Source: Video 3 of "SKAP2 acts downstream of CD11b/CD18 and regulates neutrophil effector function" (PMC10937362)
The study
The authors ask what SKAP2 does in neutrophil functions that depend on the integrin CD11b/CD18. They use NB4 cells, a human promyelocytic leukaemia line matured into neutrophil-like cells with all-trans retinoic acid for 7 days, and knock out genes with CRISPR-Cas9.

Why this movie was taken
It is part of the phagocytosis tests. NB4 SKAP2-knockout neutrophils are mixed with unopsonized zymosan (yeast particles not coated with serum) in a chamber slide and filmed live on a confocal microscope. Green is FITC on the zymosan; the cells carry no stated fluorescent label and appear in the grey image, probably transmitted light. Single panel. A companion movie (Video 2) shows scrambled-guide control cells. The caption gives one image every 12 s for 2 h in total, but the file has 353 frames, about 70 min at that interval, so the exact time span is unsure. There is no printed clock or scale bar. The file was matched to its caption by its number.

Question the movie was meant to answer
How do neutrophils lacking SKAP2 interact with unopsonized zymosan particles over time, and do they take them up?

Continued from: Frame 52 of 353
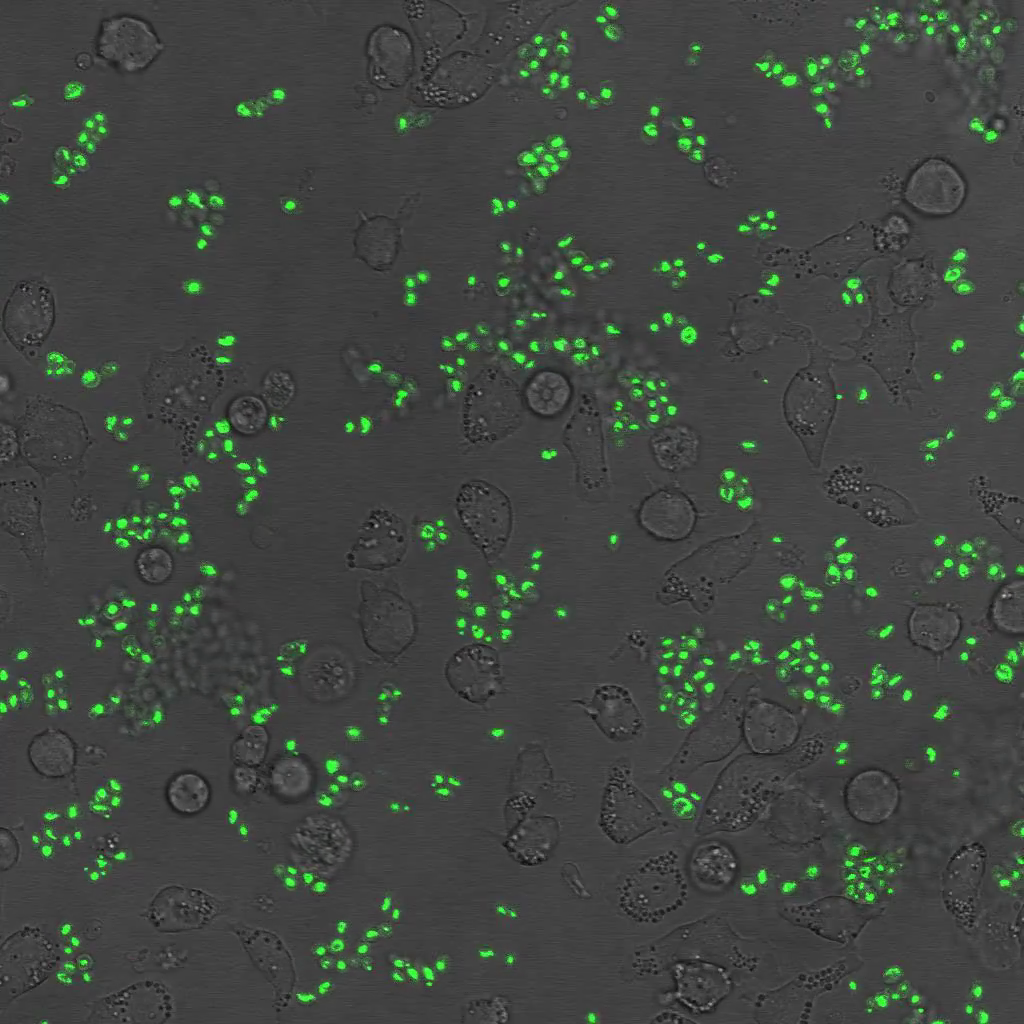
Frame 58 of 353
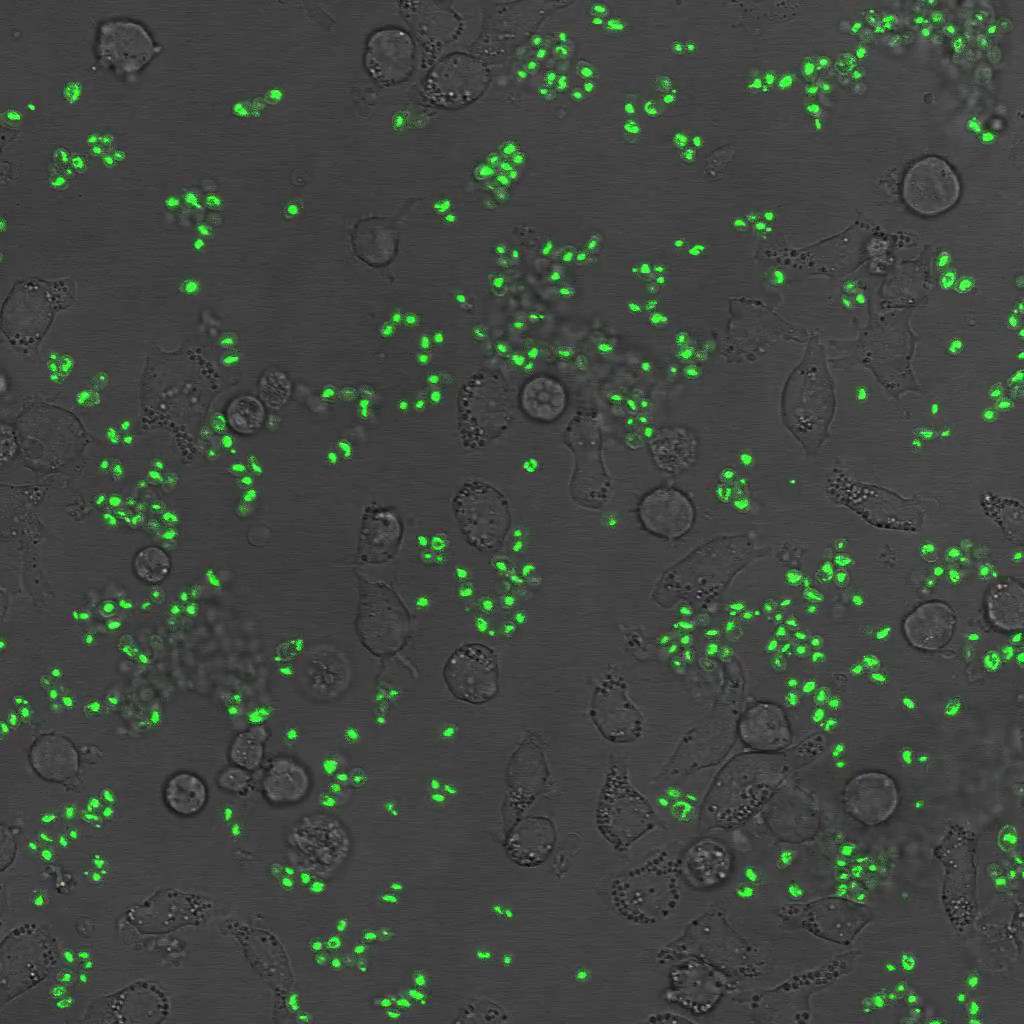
The knockout cells keep pulling in and re-extending protrusions while losing much of the yeast beside them, so shape change still does not become capture. Over about 72 s at the stated interval, zymosan bordering the vesicle-rich cell next to the round cell with internal spheres peels away as a chain, gradually and with particles still linked. The clump beside the elongated neighbour also loosens. Particle-to-particle adhesion therefore seems to outlast any contact with the cells, consistent with weak CD11b/CD18 bonds or with no binding at all.

That elongated neighbour swells at the end farthest from the yeast, where its vesicles collect, probably as contraction pushes cytoplasm along it. The oval cell near the centre withdraws its tail, and the cell below the rosette extends a thin process toward a small zymosan chain without enclosing it. The left-edge granular cell pushes out a vesicle-filled lobe. The candidate tethered clump at lower right remains in place, still without a visible cup.

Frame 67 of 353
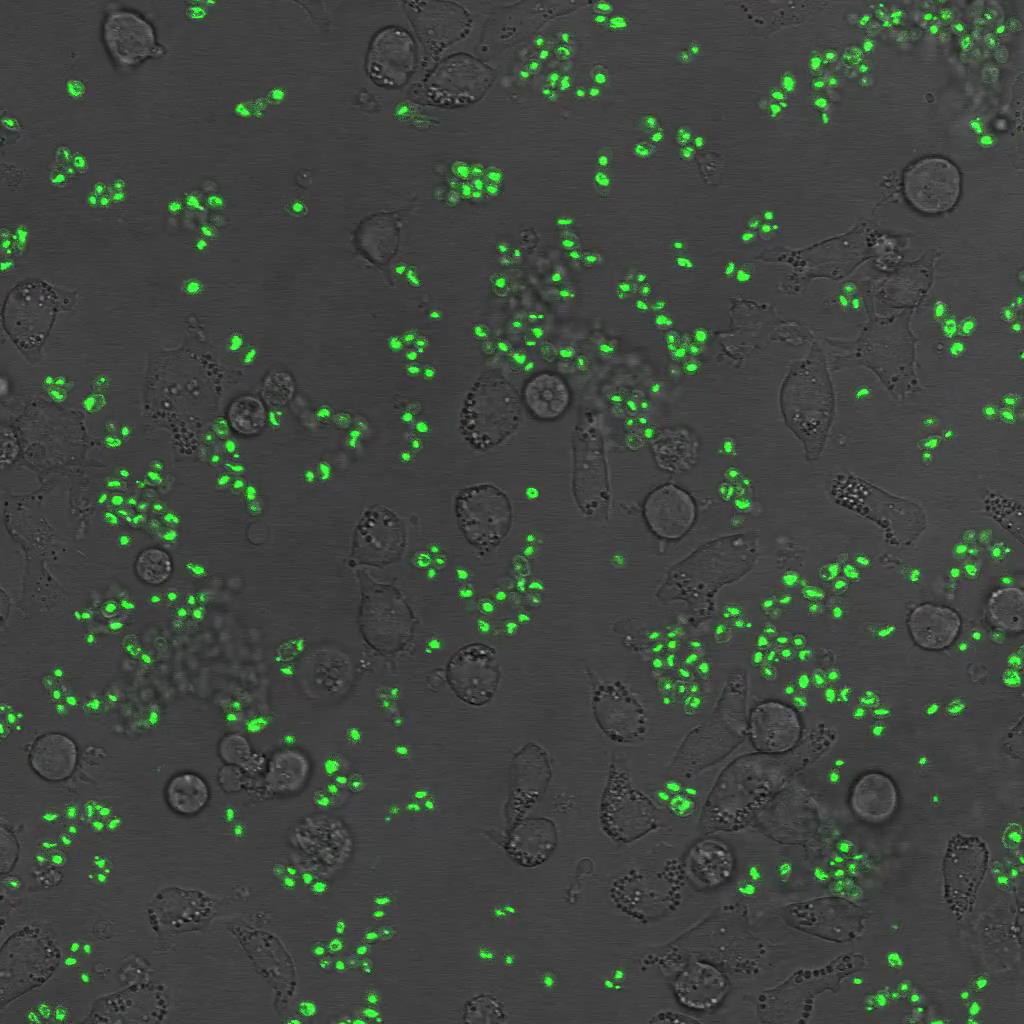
The knockout cells are separating clear protrusions from vesicle-filled bodies, so front–back polarity is still built without SKAP2, though it is not aimed at yeast. Over about 108 s at the stated interval, the vesicle-rich cell right of centre pushes a broad, vesicle-free lobe toward its lower right while its vesicles crowd at the opposite end. Actin networks probably exclude organelles from that lobe. The elongated cell beside the round cell with internal spheres loses its swollen end and becomes a slender column, whereas the cell left of centre broadens again.

The cell below the rosette withdraws the process it had extended toward a small zymosan chain and leaves the chain behind, so that probe did not become capture. A small cell above centre draws out a tail whose tip ends beside a few drifting particles, but nothing is wrapped. The yeast sheet at right loosens and shifts beside cells, while the candidate tethered clump at lower right stays put. I see no clear uptake.

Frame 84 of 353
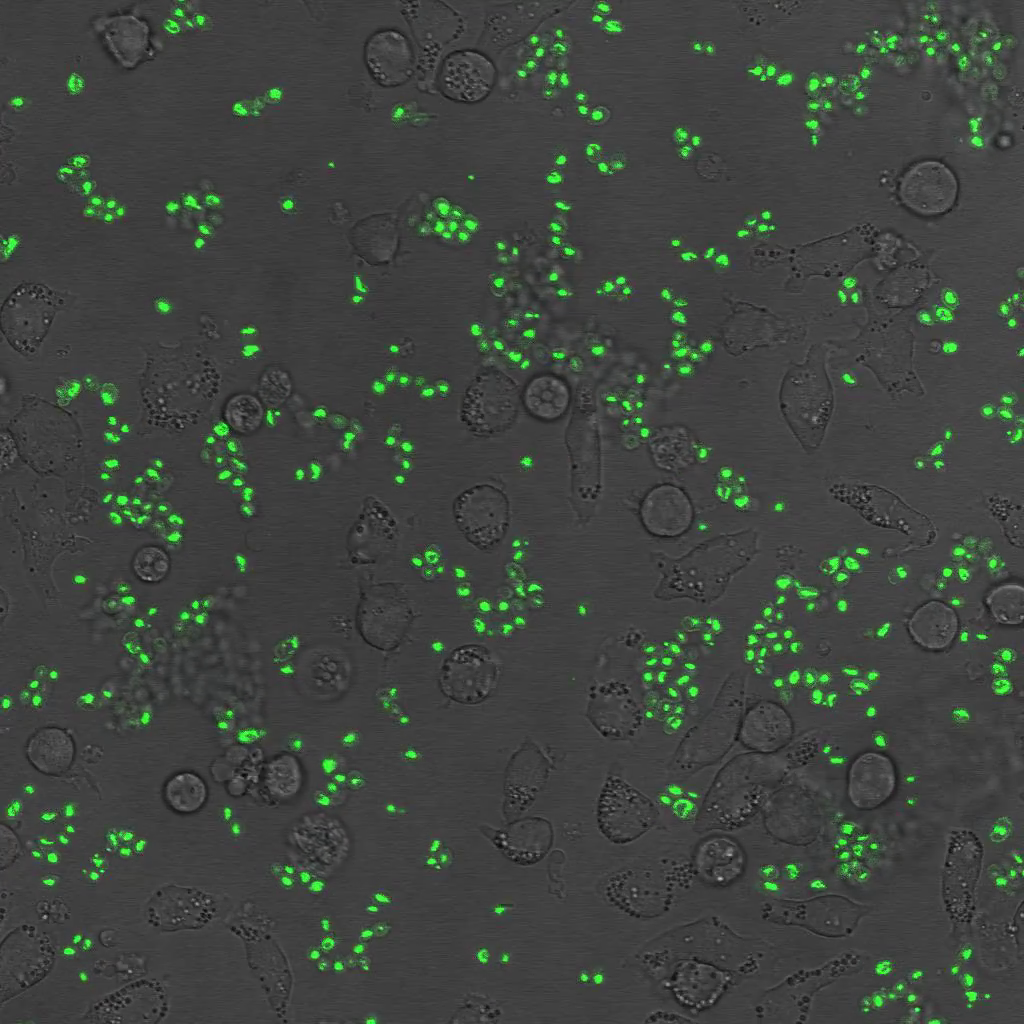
The knockout cells can still spread, but some do not keep that adhesion. Over about 3.4 min at the stated interval, the vesicle-rich cell in the top pair, flattened at first, rounds into a compact, sharply outlined sphere, mostly in the second half. Cortical actomyosin tension probably exceeds its grip on the glass, as weakened β2-integrin anchorage would allow, though normal shape cycling or cell stress could do the same. The zymosan below it is left unwrapped.

Other cells keep remodelling. The small cell above centre withdraws its long tail, and the right-hand cell with the vesicle-free lobe narrows it into a tapering end while its vesicles spread along the body. A cell beside the yeast sheet at right seems to extend a faint lobe along its border, but no cup forms.

A compact zymosan cluster drifts as a unit toward the small cell above centre, so passive transport, not cell pursuit, brings them closer. The candidate tethered clump remains; I see no clear uptake.

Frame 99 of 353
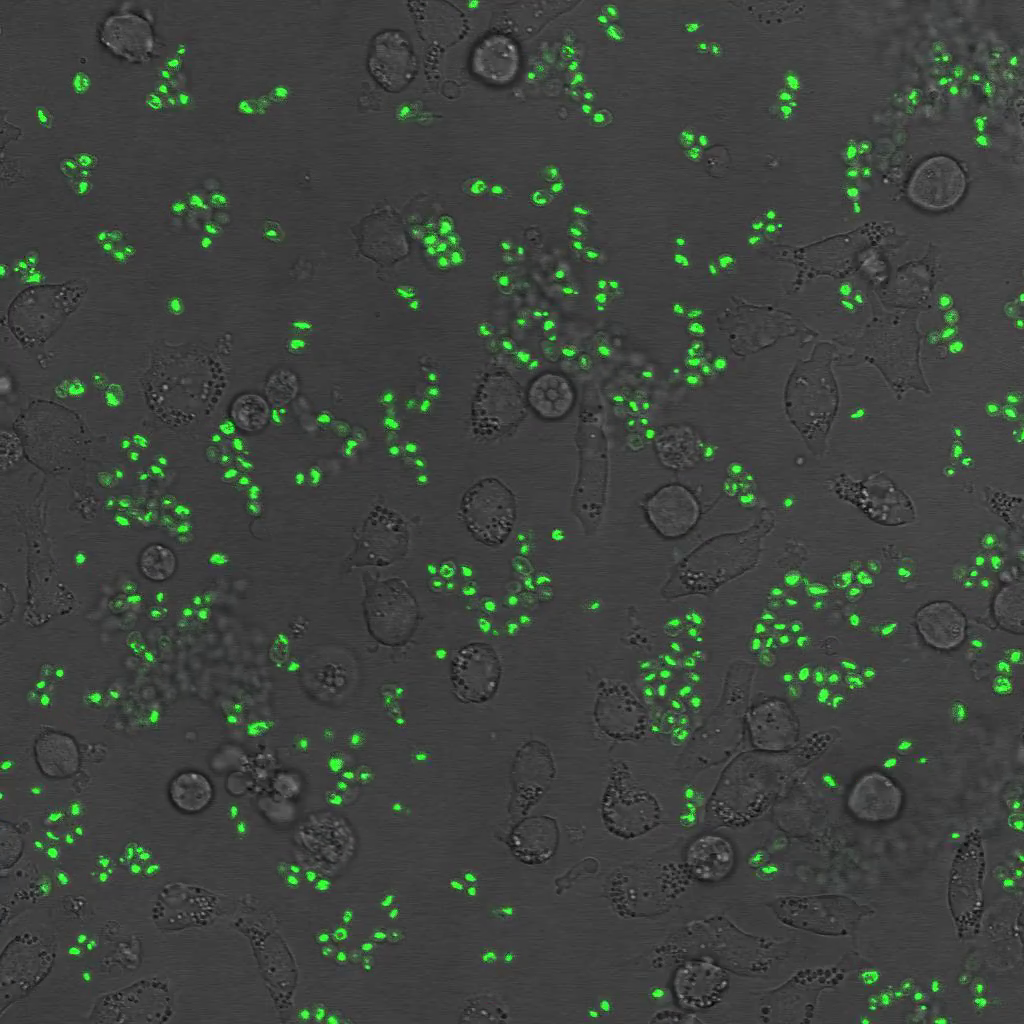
The knockout cells keep contracting and re-extending, and their closest yeast contacts still fail to become cups. Over about 3 min at the stated interval, the right-hand cell that had tapered withdraws that end into a rounded body with its vesicles packed in a narrow rear, and the thin left-edge cell narrows as its vesicles collect at one end, fitting continued actomyosin work. The rounded cell in the top pair becomes smaller and sharper-edged and shifts away from its neighbour rather than respreading, which makes its detachment look sustained. The largest sphere in the bubbly cluster at lower left, left by the spread cell that broke up earlier, divides into bulbous lobes, perhaps blebbing or dying.

The candidate tethered clump at lower right turns from a rosette into a short chain, so it was not rigidly held; the adjacent vesicle-rich cell becomes notched, but the notch holds no yeast. The compact cluster now lies against the small cell above centre, still unwrapped. A nearby lower-right clump loses its FITC late as it blurs, again suggesting defocus, not uptake.

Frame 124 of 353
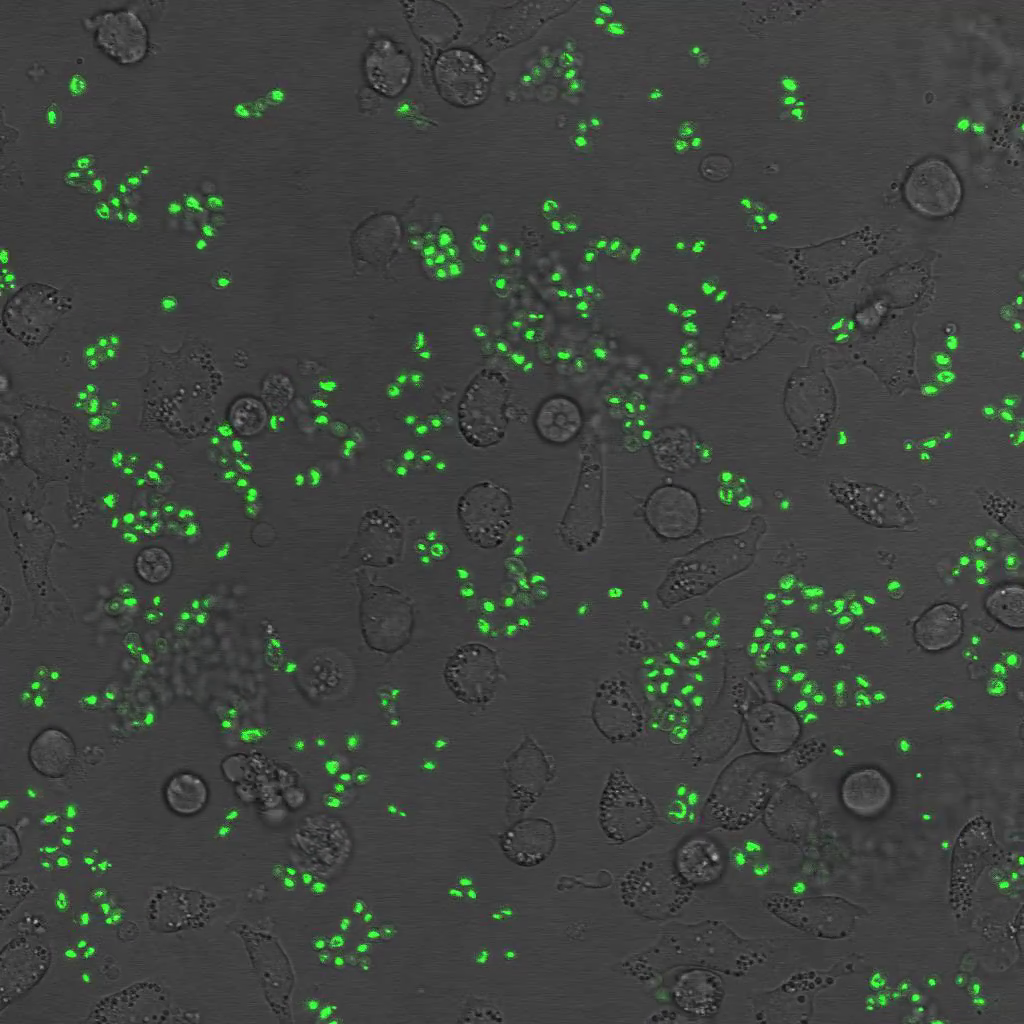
The knockout cells can reverse a loss of adhesion, so I was too quick to call the rounding in the top pair sustained: over about 5 min at the stated interval, that cell stays compact at first, then shifts against its neighbour and broadens again. The vesicle-rich cell beside the round cell with internal spheres contracts briefly and re-spreads, while its elongated neighbour gathers its body into a club at one end. Cortical tension and adhesion are therefore still trading off, probably with actomyosin driving the contractions.

Capture remains poor. The yeast chain beside the large round cell at upper right drifts away, and that cell never deforms toward it. The compact cluster stays beside the small cell above centre while loose particles move past, so some attachment is possible, to cell or glass, but no cup forms. At lower right, the notched cell fills out beside the candidate clump without enclosing it. I see no clear uptake.

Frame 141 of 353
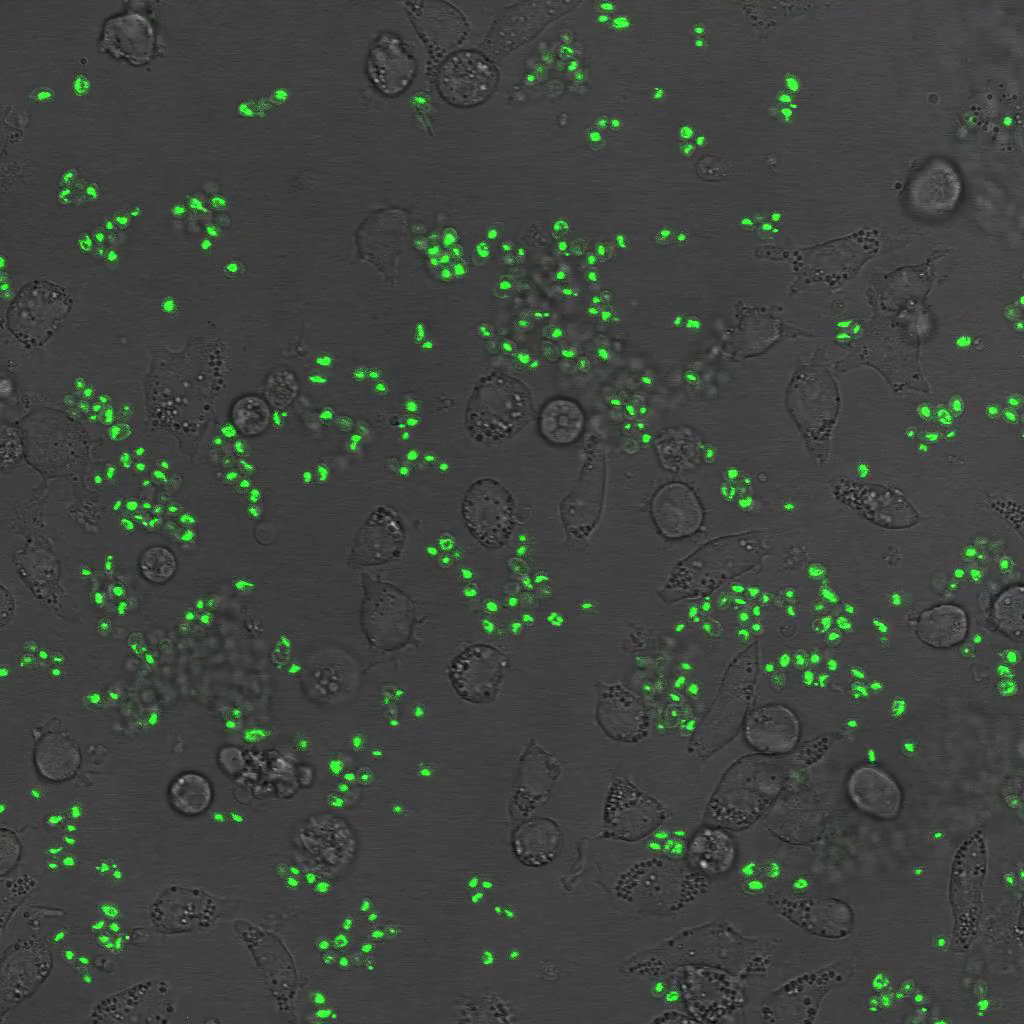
The knockout cells keep remodelling around dense yeast, but physical access still does not lead to engulfment. Over about 3.4 min at the stated interval, the elongated vesicle-rich cell right of centre absorbs its narrow end and widens as the zymosan sheet drifts up to its underside and bridges to the neighbouring clump. Below, a spread cell draws itself into a spindle that points into the gap in that yeast, yet neither cell closes membrane around a particle. Actin-driven shape change is therefore available; weak receptor engagement or poor coupling of CD11b/CD18 to actin could explain the missing cups, though only the control can test this.

The candidate tethered clump at lower right leaves its place and settles beside the adjacent round cell, so rigid attachment to the glass now looks unlikely, while loose tethering or passive drift remains possible. The small cell above centre flattens and tapers away from the compact cluster, which stays unwrapped. I see no clear uptake.

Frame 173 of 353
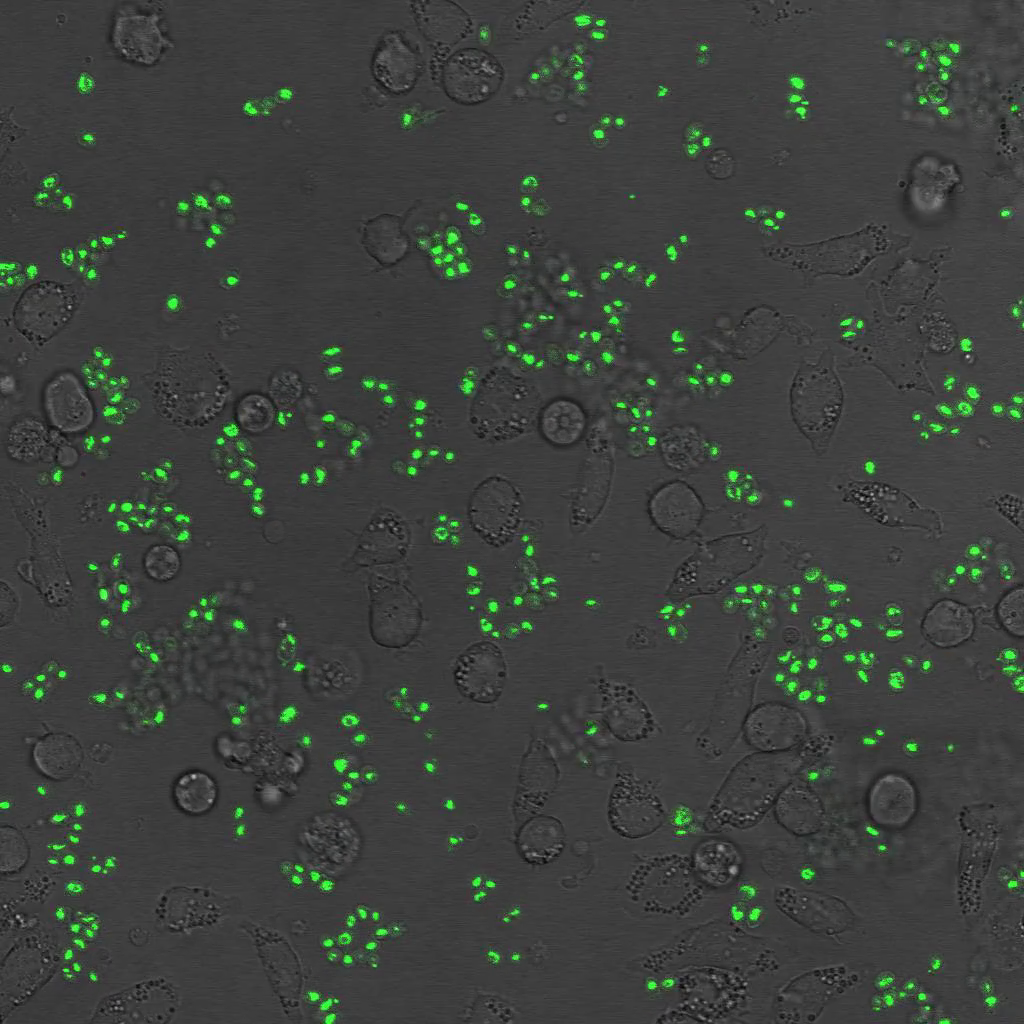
The knockout cells are mostly contracting now, and neighbouring yeast still fails to trigger engulfment. Over about 6.4 min at the stated interval, the small cell above centre rounds up early and keeps only thin projections, while the vesicle-rich cell on the left shrinks from a broad sheet to an oval. The flat left-edge cell collapses much faster: within about 24 s it pulls in its margin, leaving small spheres beside it, then rounds up against the adjacent zymosan without wrapping it. Actomyosin tension probably outweighs adhesion in these cells. The round cell at upper right wanders and becomes lobed, which suggests poor attachment and perhaps blebbing.

The lower-right clump bordering the granular cell and the spindle disappears midway, while a blurred yeast mass appears on the granular cell's far side, so drift out of focus explains the lost FITC better than uptake. The candidate tethered clump loosens and regroups as the pointed cell beside it rounds. It may be loosely bound or trapped between cells, but I see no cup.

One particle is different: among the dark vesicles of a flat cell at the upper right edge, a FITC-bright particle moves with the vesicles and dims by about a third late in the interval. It may lie inside that cell, but I did not see it enter.

